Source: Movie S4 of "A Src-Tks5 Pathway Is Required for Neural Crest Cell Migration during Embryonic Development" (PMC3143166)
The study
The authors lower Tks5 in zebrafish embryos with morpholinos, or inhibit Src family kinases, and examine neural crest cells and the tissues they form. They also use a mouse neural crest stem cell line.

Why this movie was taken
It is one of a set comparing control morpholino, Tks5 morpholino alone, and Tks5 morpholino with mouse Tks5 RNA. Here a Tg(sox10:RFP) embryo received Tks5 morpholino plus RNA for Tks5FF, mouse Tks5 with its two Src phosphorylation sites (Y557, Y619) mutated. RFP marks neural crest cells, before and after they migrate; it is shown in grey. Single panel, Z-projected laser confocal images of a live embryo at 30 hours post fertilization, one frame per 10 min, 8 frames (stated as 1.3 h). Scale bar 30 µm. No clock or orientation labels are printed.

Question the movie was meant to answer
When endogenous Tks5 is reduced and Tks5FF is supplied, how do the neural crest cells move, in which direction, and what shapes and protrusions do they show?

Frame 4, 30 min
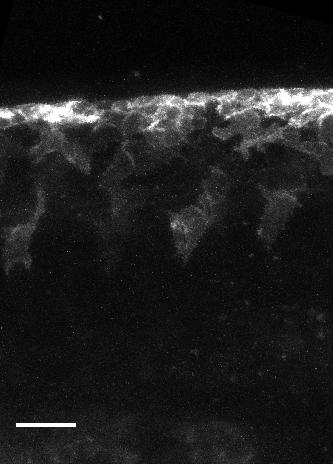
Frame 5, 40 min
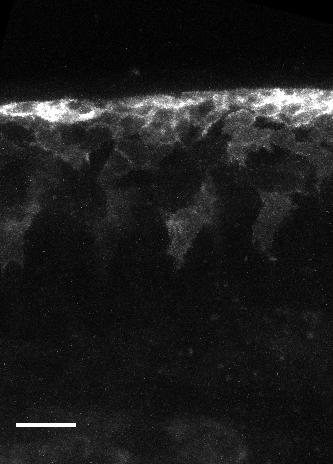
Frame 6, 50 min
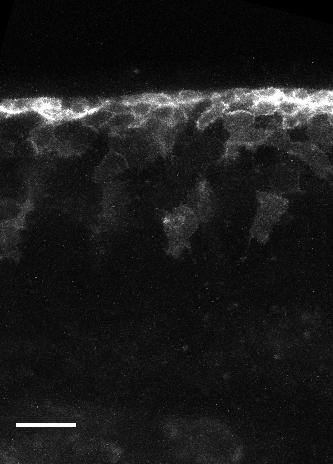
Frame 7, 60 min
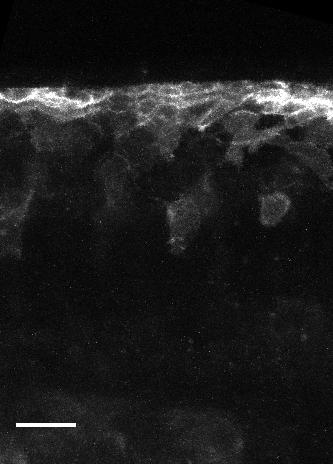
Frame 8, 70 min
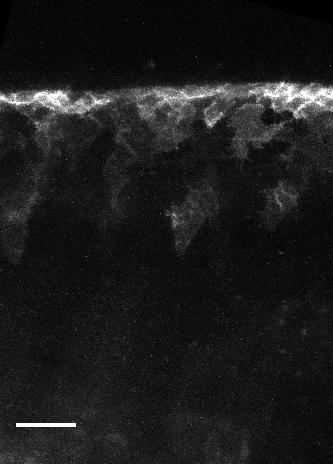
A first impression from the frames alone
A ventral crest cell loses its front, rounds to about 15-17 µm, and is irregular again within one frame. Seen: the tapered cell at 50 min, with a fine thread at its front, is a smooth bright-rimmed body at 60 min. At 70 min it is irregular, with a bright dorsal part, a dim ventral part and a branched internal ridge. Inference: this could be fast mitotic rounding with an incomplete daughter boundary, or loss of adhesion followed by re-spreading. If it is the second, Tks5FF cells may fail to hold a front and periodically reset their polarity. Two daughters are not resolved, and no blebbing or fragmentation is seen.

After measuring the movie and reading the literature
A migrating crest cell rounds up, possibly dividing
One slow neural crest cell pulls in its front, is a compact ball in a single frame and is irregular again ten minutes later, which fits the ordinary rounding of a dividing cell, although no division can be shown in this movie.

What cannot be shown comes first. No division is resolved: there is no nuclear marker, only a Z-projection, and the film ends at 70 min. One test that division could have passed came out against it. The bright internal line at 70 min has a normalised strength of 1.45, but the same cell had 1.76 at 10 min and the unrounded neighbour ranges from 1.06 to 2.44. The line therefore cannot serve as proof of a daughter boundary.

The shape change itself is real, as 1 event in 1 of 2 ventral cells measured. A tapered cell with a fine ventral thread at 50 min is compact at 60 min and irregular at 70 min. Area goes 436, 292, 380 µm² and solidity 0.79, 0.97, 0.87; a second mask agrees, and the neighbour never exceeds 0.87. The ball is about 15 µm rim to rim. Integrated signal stays level over these frames in both masks, which argues against processes leaving the imaged depth, though the neighbour's signal is less steady. The rim is brighter than the centre, but by a wide-band measure only slightly more than at 50 min. The cell had also been shrinking gradually since the first frame.

Division remains the simplest reading, at about 60%. Full rounding is what mitotic cells do in general, and zebrafish trunk crest cells are known to stall, divide and then regain speed; most front-position cells divide during migration. The Tks5-morphant movie shows a flat region, a ring and then a line across it in consecutive frames, but that was found by eye, in a dorsal and untracked cell, in 1 of 3 movies. A one-cell loss of adhesion with re-spreading stands at about 25%.

The suggestion that Tks5FF cells periodically reset polarity is untested and unsupported: nothing periodic is seen, and a similar ball occurs without FF RNA. The paper's own blot shows FF protein barely visible in FF plus morpholino embryos, fainter than the wild-type rescue, so an effect of FF itself could not be separated from the morpholino here.

The source paper uses this movie for speed and protrusions only, shows no FF stills, and gives no division data. What would be left as new, a change in how often or how fully such cells round, needs nuclear and membrane reporters at 1-2 min per frame in control, morphant, wild-type rescue and FF embryos. Published work already links protrusive shape to division without rounding.

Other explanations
1. Loss of adhesion or front with re-spreading of one cell; about 25%. For: gradual contraction over the whole movie, low protrusion in FF embryos, frame-8 ridge not distinctive. Against: only 1 event in 2 cells; nothing periodic is seen; a similar ball appears in S2 without FF RNA. An FF-specific cause is untested and has weak footing: in Fig S2 the FF protein band with MO is barely visible and fainter than the wild-type rescue band.
2. Two cells overlapping in projection, with a contact or fold as the ridge; about 9%. For: ridges at frames 1-2 and in the neighbour. Against: level signal at frames 6-8; no second cell seen to arrive.
3. Depth loss, focus or drift; about 4%. Against: signal level over frames 6-8 in two mask windows while area falls and mean brightness rises; neighbour does not round.
4. Early apoptosis; about 2%. Against: no blebs or fragments, irregular spread outline at 70 min. Acridine orange did not co-localise with most RFP crest cells in morphants; FF embryos not shown.

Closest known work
Nearest: PMC4893160 (opened): zebrafish trunk crest cells stall before division and regain speed after cytokinesis; leaders divide mostly perpendicular to migration (16/19). Same tissue; differs in resolved, tracked divisions and no Tks5 manipulation. Left as new here: one unproven rounding in one FF embryo, which is not a finding.
PMC7619237 (opened in part): protrusive trunk crest leaders can divide without rounding; rounded divisions give near-equal daughters. No Tks5 in the passages read.
PMC9214262 (opened in part): unequal leader and equal follower divisions.
PMC9129880 (opened in part): 86% of leaders divide during migration, 90% of followers before it.
PMC9698602 (opened in part): TKS5 knockdown gives mitotic errors in cultured urothelial cells; no crest.
PMC7423972 (abstract opening only): mitotic rounding in animal cells.

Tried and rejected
Ridge as evidence of a daughter boundary: tested with interior-only masks and not supported (1.45 at frame 8; 1.76 at frame 2; neighbour 1.06-2.44). The earlier version had contaminated windows. Depth loss and focus: rejected for frames 6-8. The neighbour's own signal drifts down, 82.1k/81.4k/70.1k at frames 6-8 and 62.7k/66.4k/50.0k with another mask, so level signal is supportive, not precise. One relative-threshold mask made the target itself drop at frame 8 (33.8k/35.4k/21.3k) because it left out the dim ventral part. Drift and repeats: rejected. Splitting the frame-8 mask along the ridge gave 186 and 191 µm² but the line was extrapolated, so it is not used. An automatic ring detector found the S2 ring but did not rank the target among its top hits, so it cannot count events.

